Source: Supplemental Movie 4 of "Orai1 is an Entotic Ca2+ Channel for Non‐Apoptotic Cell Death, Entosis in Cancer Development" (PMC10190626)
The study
The authors study entosis, in which one living cell is taken into a neighbour to form a cell-in-cell structure, in human MCF7 breast cancer cells. They test what calcium signalling and the plasma membrane calcium channel Orai1 do in it.

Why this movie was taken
It films Orai1 wild-type cells, for comparison with a companion movie of Orai1 knockout cells (Movie 5). The genotype comes from the movie number; nothing in the frames confirms it. Cells express mCherry-GCaMP6s-CAAX, a calcium reporter targeted to the plasma membrane: GCaMP6s (green) brightens when calcium rises; mCherry (red) is calcium-insensitive and serves as the expression reference. Detached cells were embedded in growth medium with 0.3% low-melting agarose on a non-adhesive dish and imaged by confocal microscopy at 37 °C. Single panel, red and green merged; the text gives 30 s intervals, and the printed clock runs from 0 to about 2 h 59 min 30 s. Scale bar 20 µm. Yellow arrowheads are not explained for this movie.

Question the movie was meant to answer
Does calcium near the plasma membrane change in these cells over time, and if so in which cells, where and when relative to any cell-in-cell formation?

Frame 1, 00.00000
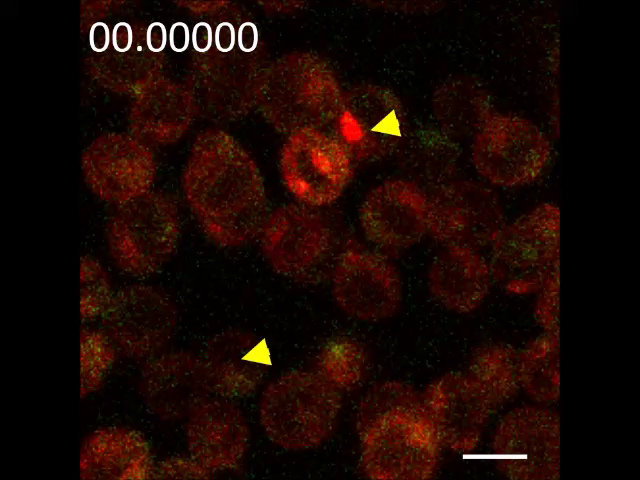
These MCF7 cells have lost their attachment to a substrate, so they round up and rely on one another for adhesion, the condition in which entosis occurs. In entosis, known from other work, cadherin junctions join two living cells, and the stiffer cell uses RhoA/ROCK-driven actomyosin contraction to push into its softer neighbour, ending up in a vacuole where it often dies. Orai1 admits calcium through the plasma membrane, classically when STIM1 senses depleted ER stores, and this calcium could locally activate myosin. The reporter tests for that: GCaMP6s rising against steady mCherry would mean calcium is increasing.

At the start the cells are mostly quiet. They are round to oval, about 20 µm across, and many touch, while GCaMP6s is weak and patchy with no cell clearly flaring. The mCherry fills much of each cell body around darker centres, probably nuclei, so the reporter is not confined to the surface and some signal may come from internal membranes.

Beside the upper arrowhead, a compact mCherry-rich body lacks matching GCaMP6s, so it is not evidence of high calcium; it may be aggregated reporter or an acidic compartment that quenches GCaMP. The adjacent cell has bright inclusions around a dark space, but one section cannot establish engulfment. The cells near the lower arrowhead are dim, giving a low baseline.

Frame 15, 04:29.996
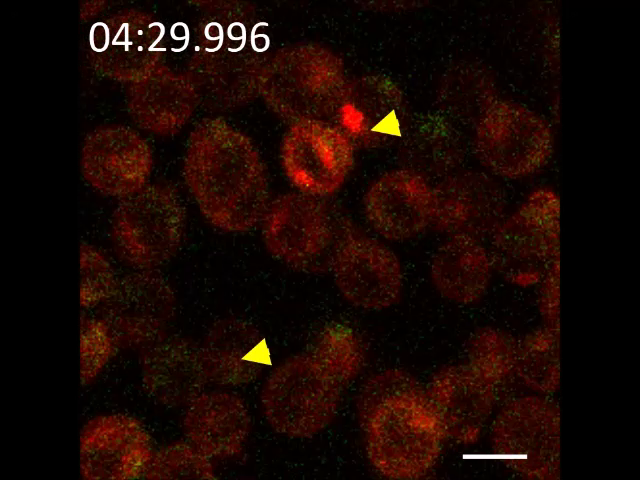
The dim cell beside the lower arrowhead already makes weak, brief calcium rises, while its neighbours stay near baseline. Its GCaMP6s roughly doubles across the whole cell at 02:30 and again at 04:30, each time in one image only, while its faint mCherry holds steady. Calcium therefore rises and is cleared in under a minute, which suggests a small ER release or a short Orai1 opening ended by pumps; the reporter cannot separate them.

Elsewhere GCaMP6s remains weak and grainy. Its most persistent patches, at the outer end of the small cell resting on a larger one and in the dim cell beyond the upper arrowhead, were present from the start, so they may mark slightly higher resting calcium or uneven reporter rather than new influx.

The neighbours keep their contacts and rounded outlines while the whole group shifts together, which is sample drift rather than migration, and none visibly enters another. Adhesion alone is not producing a sustained calcium rise here. The mCherry-rich body still lacks GCaMP6s, and the inclusions around the dark space persist, suggesting a stable internal compartment, not an engulfment under way.

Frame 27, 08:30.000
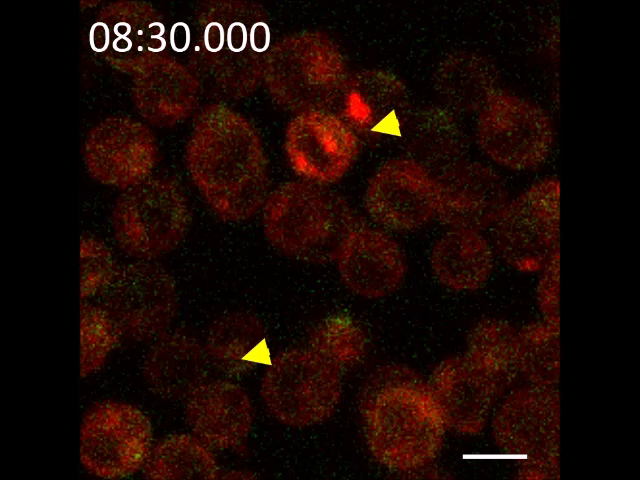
The rounded cell beside the upper arrowhead fires a brief, cell-wide calcium transient, the first strong one in this movie. It is at baseline at 06:30, its GCaMP6s rises more than threefold at 07:00, and it is back at baseline by 07:30. Its mCherry does not rise to match, so this is a calcium rise rather than more reporter or a focus shift. GCaMP6s brightens around the whole rim and through the interior, with no obvious bias toward a contact, but at this sampling a local starting point could already have spread.

Touching neighbours stay dim, so the signal is confined to one cell. The lower-arrowhead cell, some distance away, makes another weak rise at 06:30. A rise and fall within a minute suggests channel opening followed by clearance by calcium pumps, probably ER release, Orai1 entry, or both; the reporter cannot separate them. The cell keeps its outline and inclusions, and no engulfment follows within this interval. The mCherry-rich body next to it, in another cell, does not brighten with it.

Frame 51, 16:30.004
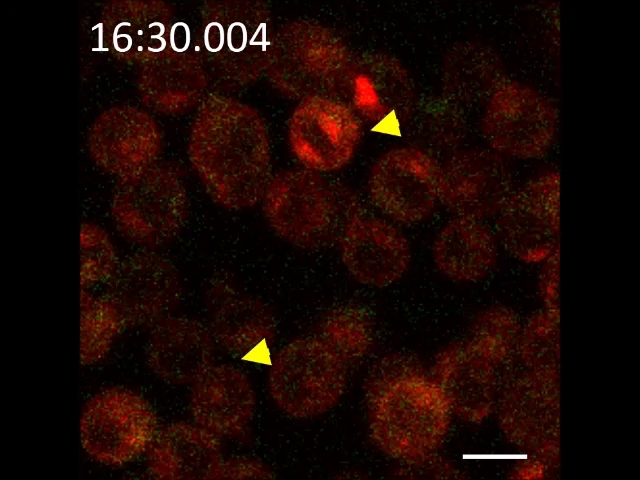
A second cell now fires strong calcium transients, and the first fires again. The cell beside the upper arrowhead repeats its full rise at 10:30, with GCaMP6s again more than three times baseline and gone by 11:00, three and a half minutes after its first. The dim cell at the lower edge of the group, touching the brighter corner cell, then fires twice, at 12:00 and 14:00, its GCaMP6s rising about five- to sevenfold across the whole visible cell without a comparable rise in mCherry. Each pulse occupies one image, so calcium rises and is cleared within a minute, and the cell is ready to fire again two minutes later.

The corner cell does not light up with it, so the signal again stays within one cell, arguing against a wave passing through contacts. Repeated pulses minutes apart suggest calcium stores that release and refill, perhaps with Orai1's help. The lower-arrowhead cell makes one more weak rise at 10:30.

None of these cells enters a neighbour or visibly changes shape, and the inclusions around the dark space persist. Transients thus occur here without immediate engulfment.

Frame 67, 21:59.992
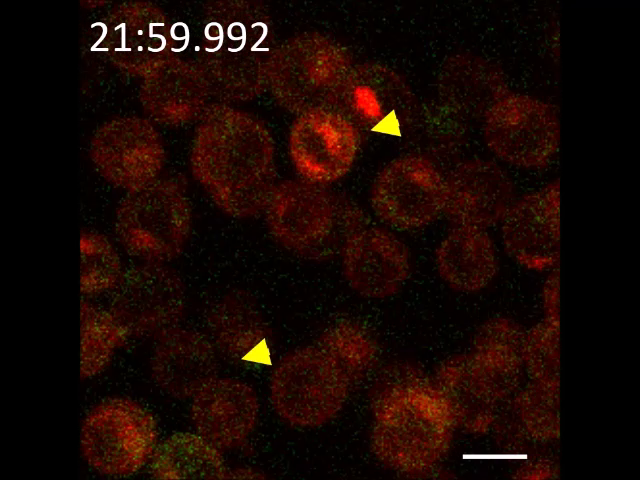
More cells join the firing, and pulses begin to coincide. A dim cell on the far side of the upper arrowhead, quiet until now, brightens across its whole body at 17:00 and is back to baseline by 17:30. The dim cell at the tip of the lower arrowhead, which had made only weak rises, fires its first strong one at 20:00, with GCaMP6s nearly five times baseline around the rim and through most of the cell; its mCherry stays faint, so calcium has risen rather than the cell moving into focus. Weaker rises flank it at 18:30 and 21:30.

At 20:30 the cell beside the upper arrowhead and the lower-edge cell fire together, and the lower-edge cell fires again at 22:00. They lie far apart and the cells between them stay dim, so two independent pulses overlapping is likelier than a wave through contacts.

Each pulse is over within a minute and recurs within minutes. Store release and refilling, with Orai1 supplying calcium between or during pulses, would probably allow that, but the reporter cannot show the source. None of these cells visibly enters a neighbour, so the transients still lack a link to engulfment.

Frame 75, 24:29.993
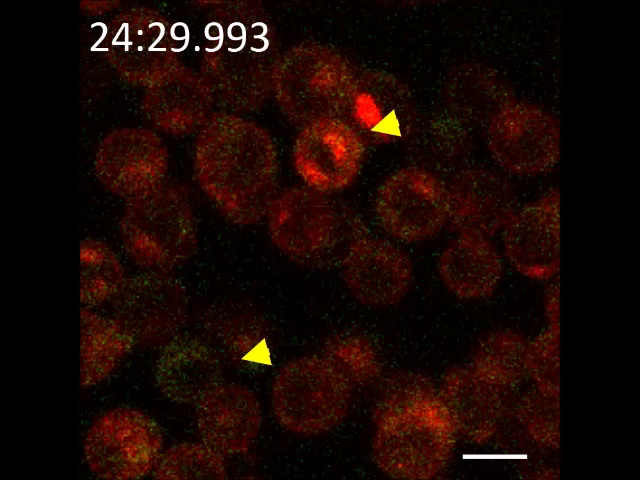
The cells beside both arrowheads fire again, so recurrent transients are a property of at least three cells. The cell beside the upper arrowhead is at its GCaMP6s baseline at 23:00, about doubled around its rim and cytoplasm at 23:30, and back near baseline by 24:00, three minutes after its previous pulse. Calcium thus rises and is mostly cleared within a minute, which implies strong extrusion or reuptake, probably by PMCA and SERCA pumps. GCaMP6s over its mCherry-rich inclusions rises nearly as many-fold as in the surrounding cytoplasm, so at least part of the signal there reports cytosolic calcium, either from reporter on the outside of internal membranes or from cytoplasm in the same optical section.

The lower-edge cell has recovered by 23:00. At 24:30 the lower-arrowhead cell brightens about threefold, four and a half minutes after its last strong transient. The different intervals and quiet neighbours suggest that each cell cycles independently, perhaps through ER release and Orai1-supported refilling. None visibly enters a neighbour.

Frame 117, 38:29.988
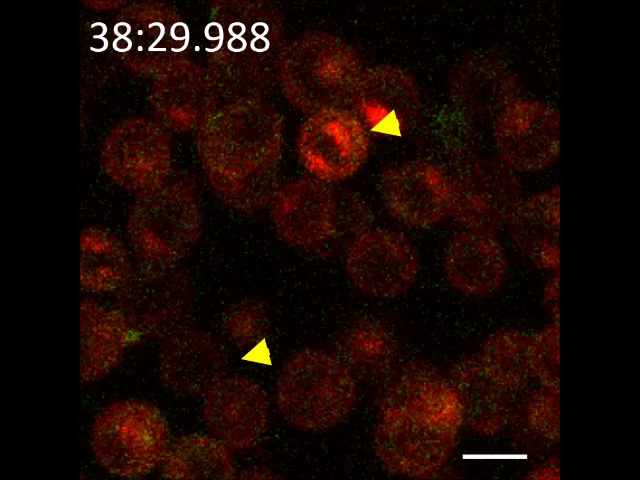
The three repeat firers now pulse every one to a few minutes, as expected if each refills its calcium stores quickly, perhaps with Orai1's help. The lower-arrowhead cell is almost regular, its GCaMP6s about fivefold up at 26:00, 27:30, 29:00, 30:30 and 32:00, then weaker at 34:30 and 36:00. The cell beside the upper arrowhead fires at 27:00, 29:30, 30:30, 33:00, 35:30, 37:00 and 38:00, and the lower-edge cell at 29:00, 31:30 and 33:00. Each returns to baseline in the next image and mCherry holds steady, so these are separate pulses of under a minute, not long rises.

A cell at the opposite edge of the group fires once, at 30:30, together with both arrowhead cells. Cells between them stay quiet, making chance overlap likelier than a wave through contacts.

A small GCaMP6s-rich spot at the tip of a neighbour of the lower-arrowhead cell appears by about 26:00 and persists, possibly a bleb or local calcium. By 38:30 the large cell left of the upper-arrowhead cell shows a rounded contour above a crescent, which could be overlap or early invasion; one section cannot tell.

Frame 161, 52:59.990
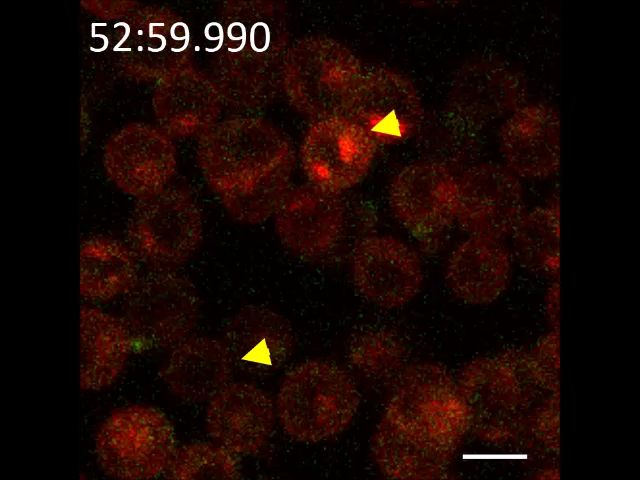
All three repeat firers keep pulsing, and the cell beside the upper arrowhead is the busiest. It fires at 39:00, 40:00, 42:30, 43:30, 45:00, 46:00 and 49:00, with weaker rises at 47:00 and 51:00, its GCaMP6s returning to baseline between each while mCherry changes little. The pulses at 43:30 and 45:00 match its first ones, more than three times baseline. This is a train of short pulses about a minute apart rather than one sustained rise, so release or entry stops and pumps catch up each time. The lower-edge cell fires at 42:30, 45:00, 46:30, 47:30 and 52:30, and the lower-arrowhead cell only at 45:30 and 48:30, so rates differ between cells. Touching neighbours stay dim.

In the large cell to the left, the boundary between the rounded contour and the crescent sharpens into a slanting mCherry band that persists from about 46:00. Two membranes pressed together would probably produce this, so one cell may be indenting another, but overlap remains possible and no enclosure is visible. Neither partner shows a cell-wide calcium rise, so the firing cell is not visibly the invader.

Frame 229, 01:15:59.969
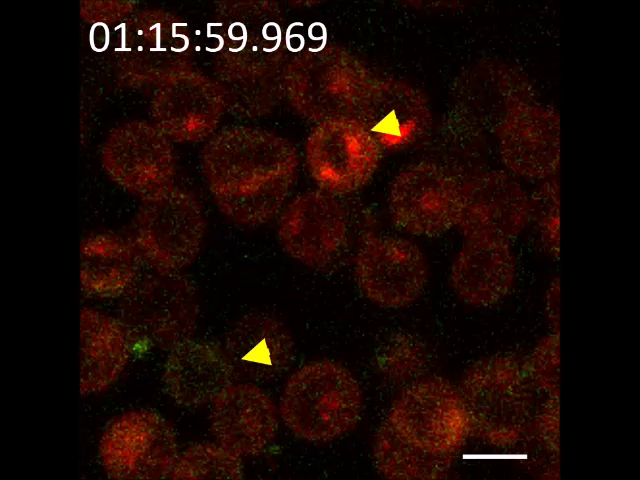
The repeat firers pulse rapidly but independently. The cell beside the upper arrowhead fires about a dozen times, in runs at one-minute spacing (55:30–57:30, 01:05:00–01:07:00) and strongly at 01:11:00. The lower-edge cell fires in similar runs, strongest at 55:00, 01:04:30 and 01:11:00, and the lower-arrowhead cell at 01:00:00, 01:14:00 and 01:16:00, with weaker pulses between. Every pulse is gone within a minute. All three are bright together at 01:03:30 and 01:06:00, but pairs coincide across the movie no more often than unrelated trains would, so no shared trigger or wave need be invoked.

The large pair to the left now shares a smoother, rounder outline, with the mCherry band running across it. The cells have probably widened and tightened their contact, as cadherin adhesion would allow, but the band does not close around either cell, so this is not yet engulfment. No cell-wide GCaMP6s rise accompanies the change.

The persistent GCaMP6s-rich spot by the lower-arrowhead cell's neighbour remains, and a similar one appears beside another dim cell from about 57:00, brightest near 01:12:00, perhaps a bleb or local calcium.

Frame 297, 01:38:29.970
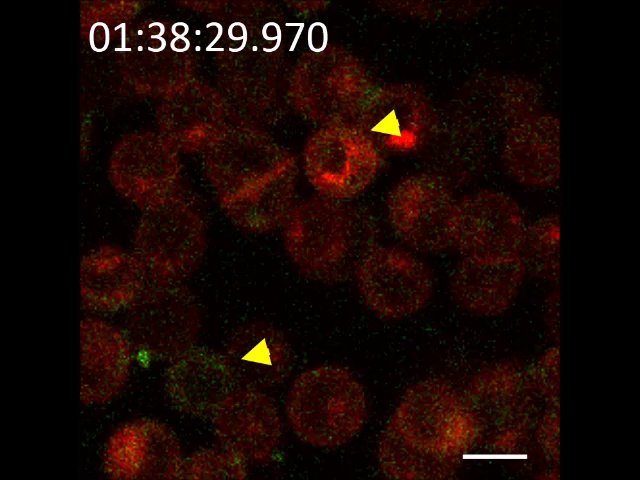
The cells beside both arrowheads are now firing fast, ninety minutes after detachment, so calcium can still be released, cleared and replenished minute by minute. The upper-arrowhead cell fires eleven times, strongest at 01:21:30, 01:24:30 and 01:31:00, with a run every minute from 01:28:00 to 01:32:00 and then a pause. The lower-arrowhead cell reaches three to five times baseline at 01:19:00, 01:22:30, 01:24:30, 01:28:30 and 01:38:30, and the lower-edge cell fires from 01:19:30 to 01:34:30. The neighbour carrying the mCherry-rich body fires its one clear transient at 01:23:00, when the touching repeat firer is quiet, and the dim cell beyond the upper arrowhead fires at 01:28:30. Firing is thus wider than three cells but still not passed through contacts.

In the large pair, the mCherry band straightens and the outlines notch where it meets the surface. Two adherent cells flattened against each other would look like this, which weakens the earlier suggestion of invasion. From about 01:24 a small GCaMP6s patch persists on the lower partner's side opposite the contact, and another emerges on the edge of the upper-arrowhead cell's upper neighbour. A fainter band forms between two touching cells at the far right, probably a flattened contact; neither is enclosed.

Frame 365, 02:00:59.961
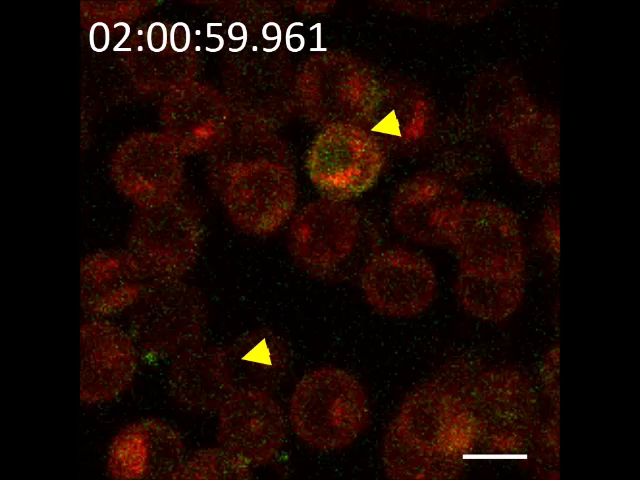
The lower partner of the large pair rounds up and bulges toward its neighbour, which could be the start of invasion and partly revives the idea I had set aside. Their mCherry band is straight until 01:46, arches toward the upper partner at 01:50, and gives way to a nearly complete round outline by 01:53:30, with the upper cell left as a dim cap. Higher cortical tension in the lower cell, probably from actomyosin, would do this. So would a loosening contact or the upper cell leaving the focal plane, and no enclosure is visible. The lower cell's small GCaMP6s patch persists throughout, but neither partner fires a cell-wide calcium rise, so calcium pulses do not accompany this change.

The upper-arrowhead cell fires about nine times, once a minute from 01:40 to 01:43, strongest at 01:46:30, then more sparsely at 01:52:00, 01:55:00 and 02:01:00. The lower-arrowhead cell fires strongly at 01:40:00, 01:42:30, 01:45:30 and 01:47:00, then falls quiet after 01:49:00. The lower-edge cell keeps pulsing, most strongly at 01:51:30. Touching neighbours stay dim, and none of the three enters or engulfs a neighbour.

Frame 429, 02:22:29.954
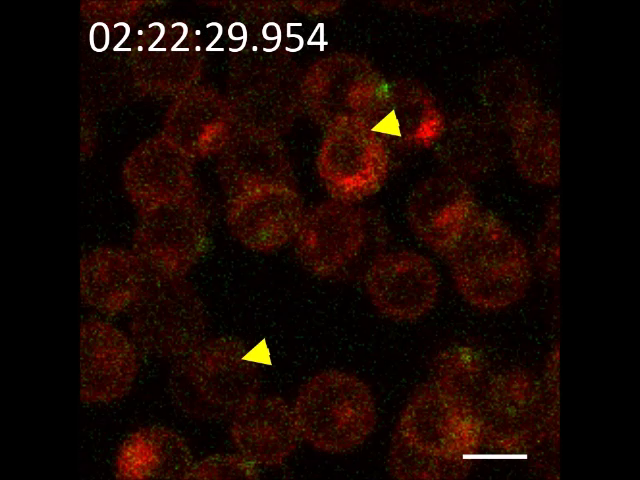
The lower-arrowhead cell, a repeat firer, is now deformed by the neighbour at its arrowhead side, making this pair a candidate cell-in-cell structure. The neighbour's rim bows into it from about 02:06, and by 02:16 the firer is a crescent around one side of a round partner. It fires strongly at 02:01:30 and 02:04:30, more weakly at 02:07:00 and 02:09:00, when its body is already a ring around the bulge, and faintly at 02:19:00, while the partner stays dark. If this is entosis, the firing cell is the receiving one; overlap in one section remains possible.

The upper-arrowhead cell pulses about eleven times, strongest at 02:08:30 and 02:15:30 and back to baseline within a minute each time. By 02:22:30 it is elongated, its end toward the upper neighbour narrowed.

The left pair keeps an arched contact without enclosure. At the far right, two touching cells lose the band between them between 02:15:30 and 02:19 and share one outline; sliding out of the plane is as likely as entry. The GCaMP6s patch on the firing cell's upper neighbour sharpens, while the long-lived one near the lower arrowhead fades by 02:22:30. These could be blebs or local calcium.

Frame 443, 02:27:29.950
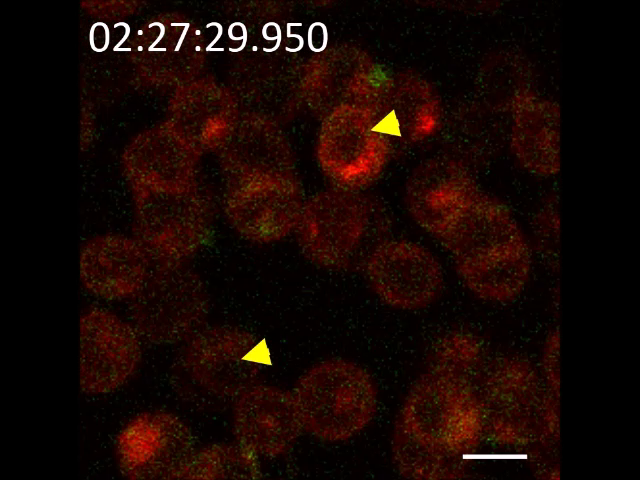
The cell beside the upper arrowhead fires twice more, now with its narrowed front pressed against its upper neighbour. Its GCaMP6s about doubles at 02:25:30, is back to baseline by 02:26:00, and rises more than threefold at 02:27:00 before falling again by 02:27:30, with mCherry steady. Calcium thus rises and is cleared within a minute, and a full-sized pulse is possible only a minute and a half after a smaller one. GCaMP6s brightens around the whole cell, not just at the contact, and its neighbours stay dim. The cell is still outside the neighbour. The lower-edge cell makes a weak rise at 02:25:00. The crescent-shaped cell at the lower arrowhead stays silent, still curved around its round partner.

At the far right, the mCherry band returns by 02:23:30 and crosses the pair clearly by 02:27:30, so the apparent merger I noted was probably a shift in plane rather than engulfment. The GCaMP6s patch on the upper-arrowhead cell's neighbour persists, still of uncertain origin and without visible cell entry.

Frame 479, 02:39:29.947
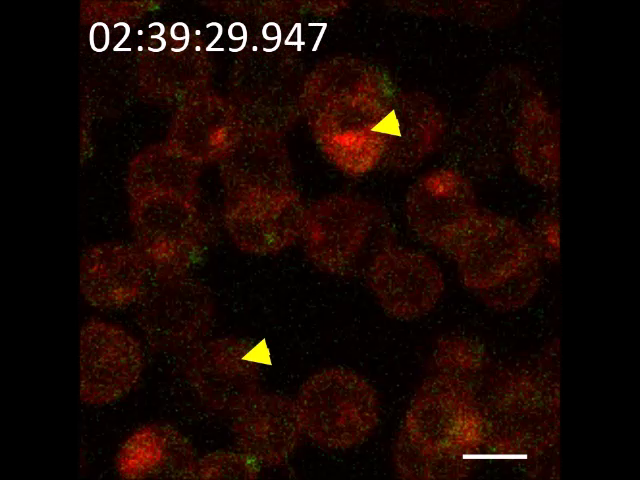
The cell beside the upper arrowhead, the most persistent firer, now pushes into its upper neighbour and may be starting to enter it. The pair shortens from about 45 to 37 µm, most of it after 02:37. The cell's round dark space, probably its nucleus, and its front move within the neighbour's outline, while the mCherry-rich inclusions gather behind into a compact mass and the free end tapers. Actomyosin contraction at the free end could drive such a push. A change of plane or a rotation could look the same, and the mCherry-rich body in the adjacent cell fades just then, so I would not yet call this engulfment.

The mover fires one more cell-wide pulse, at 02:34:30, when GCaMP6s rises by about 80% for a single image, and is then silent through the rapid phase. Its calcium pulses therefore run up to the advance but do not accompany it. The lower-edge cell, which is not moving, fires at 02:30:00 and 02:36:00. The patch at the upper neighbour's outer edge persists, away from the new overlap, so it does not mark entry.

At the far right, the band now bows into the lower partner, leaving it crescent-shaped: indentation or overlap, without enclosure.

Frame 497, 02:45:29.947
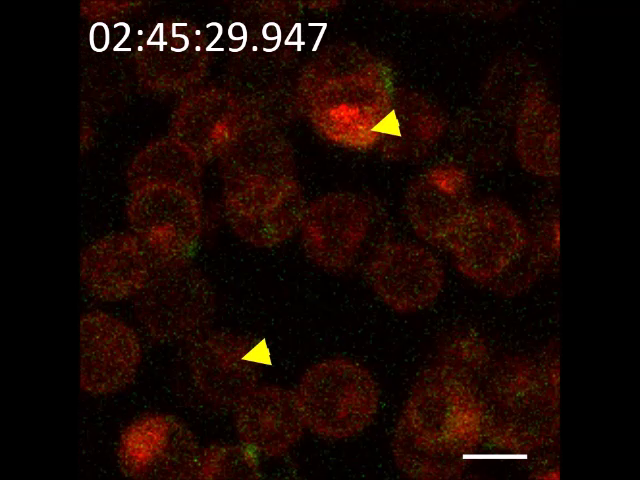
The cell beside the upper arrowhead moves further into its upper neighbour, making this the strongest candidate for entosis so far. Its free end advances and the pair shortens from roughly 37 to 32 µm, too much for the group's small upward drift to explain. By 02:45:30 the cell's mCherry-rich mass lies well inside a single rounded outline, with the dimmer neighbour forming a cap over it. Actomyosin contracting behind the firing cell would probably drive this, while the softer neighbour deforms around it. The free end is still exposed, so internalisation is incomplete, and sliding over one another remains possible.

No cell-wide calcium transient is caught in either partner during the advance, although the mover fired repeatedly beforehand. The GCaMP6s patch persists and lengthens slightly along the neighbour's outer edge. It is not at the mover's free end, so any local calcium there would be in the receiving cell, or in a bleb.

The left pair keeps its arched contact, with neither cell enclosed.

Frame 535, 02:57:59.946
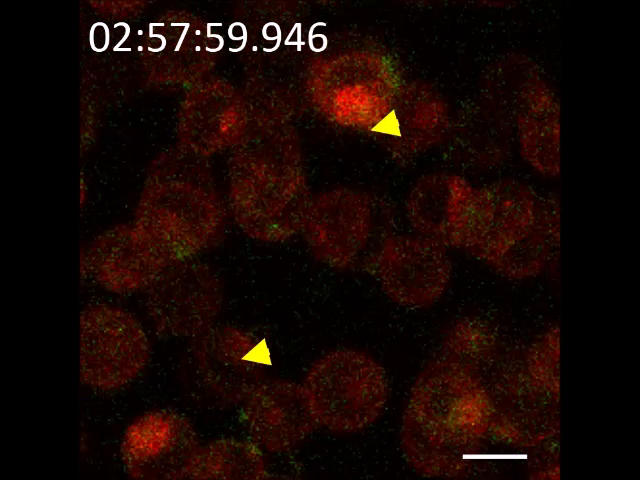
The cell beside the upper arrowhead settles into its upper neighbour, strengthening the case for entosis, but the advance has slowed. The pair shortens only from about 33 to 30 µm as both drift away from the arrowhead together. By 02:58 the mover is a compact, mCherry-rich mass with a dark space and an arched front rim, set into a nearly round outline under the neighbour's dim cap. The neighbour covers its front and part of its flanks; no rim is visible over its rear, so uptake may be incomplete and overlap remains possible.

No cell-wide GCaMP6s pulse occurs in either partner in any 30 s image, although the lower-edge cell still fires at 02:46:00 and 02:52:00, so pulses remain detectable. The patch on the neighbour's outer edge dims but persists, so it does not time this advance.

To the right, a dim cell reveals a round dark space, a vacuole or nucleus, as its mCherry-rich body stretches along the contact with its neighbour; rotation could explain both. Among the cells on the left, one rounded cell bows an arched rim into the cell above it, and the crescent at the lower arrowhead remains, both without visible enclosure.

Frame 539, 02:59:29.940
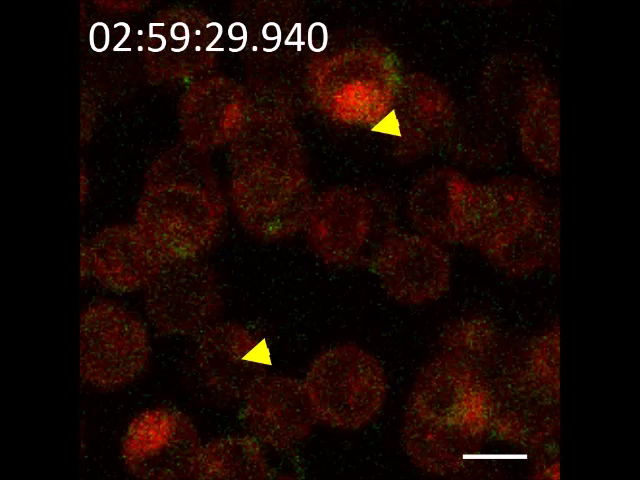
The lower-edge cell fires one more calcium transient as the film ends, so it can still mobilise calcium three hours after detachment. Its GCaMP6s is near baseline at 02:58:00, bright across the visible part of the cell at 02:58:30 and back down by 02:59:00. A rise and clearance within a minute suggests a brief ER release or Orai1 opening, ended by pumps. The touching corner cell stays dim, so the signal again does not visibly spread through contacts.

The pair at the upper arrowhead holds its compact, nearly round form, without calcium firing in either partner. The mover's mCherry-rich mass stays beneath the neighbour's cap, and no rim clearly closes around it, so this remains probable, incomplete entosis. The neighbour's GCaMP6s patch also persists, and the crescent at the lower arrowhead stays silent.

Overall, wild-type cells show repeated, cell-autonomous transients. The likeliest invader and the likeliest second receiver both fired often beforehand and fell quiet as contact turned to overlap, while the lower-edge cell fired on without entering or receiving anyone. That order is suggestive, but it does not show that calcium drives entry.

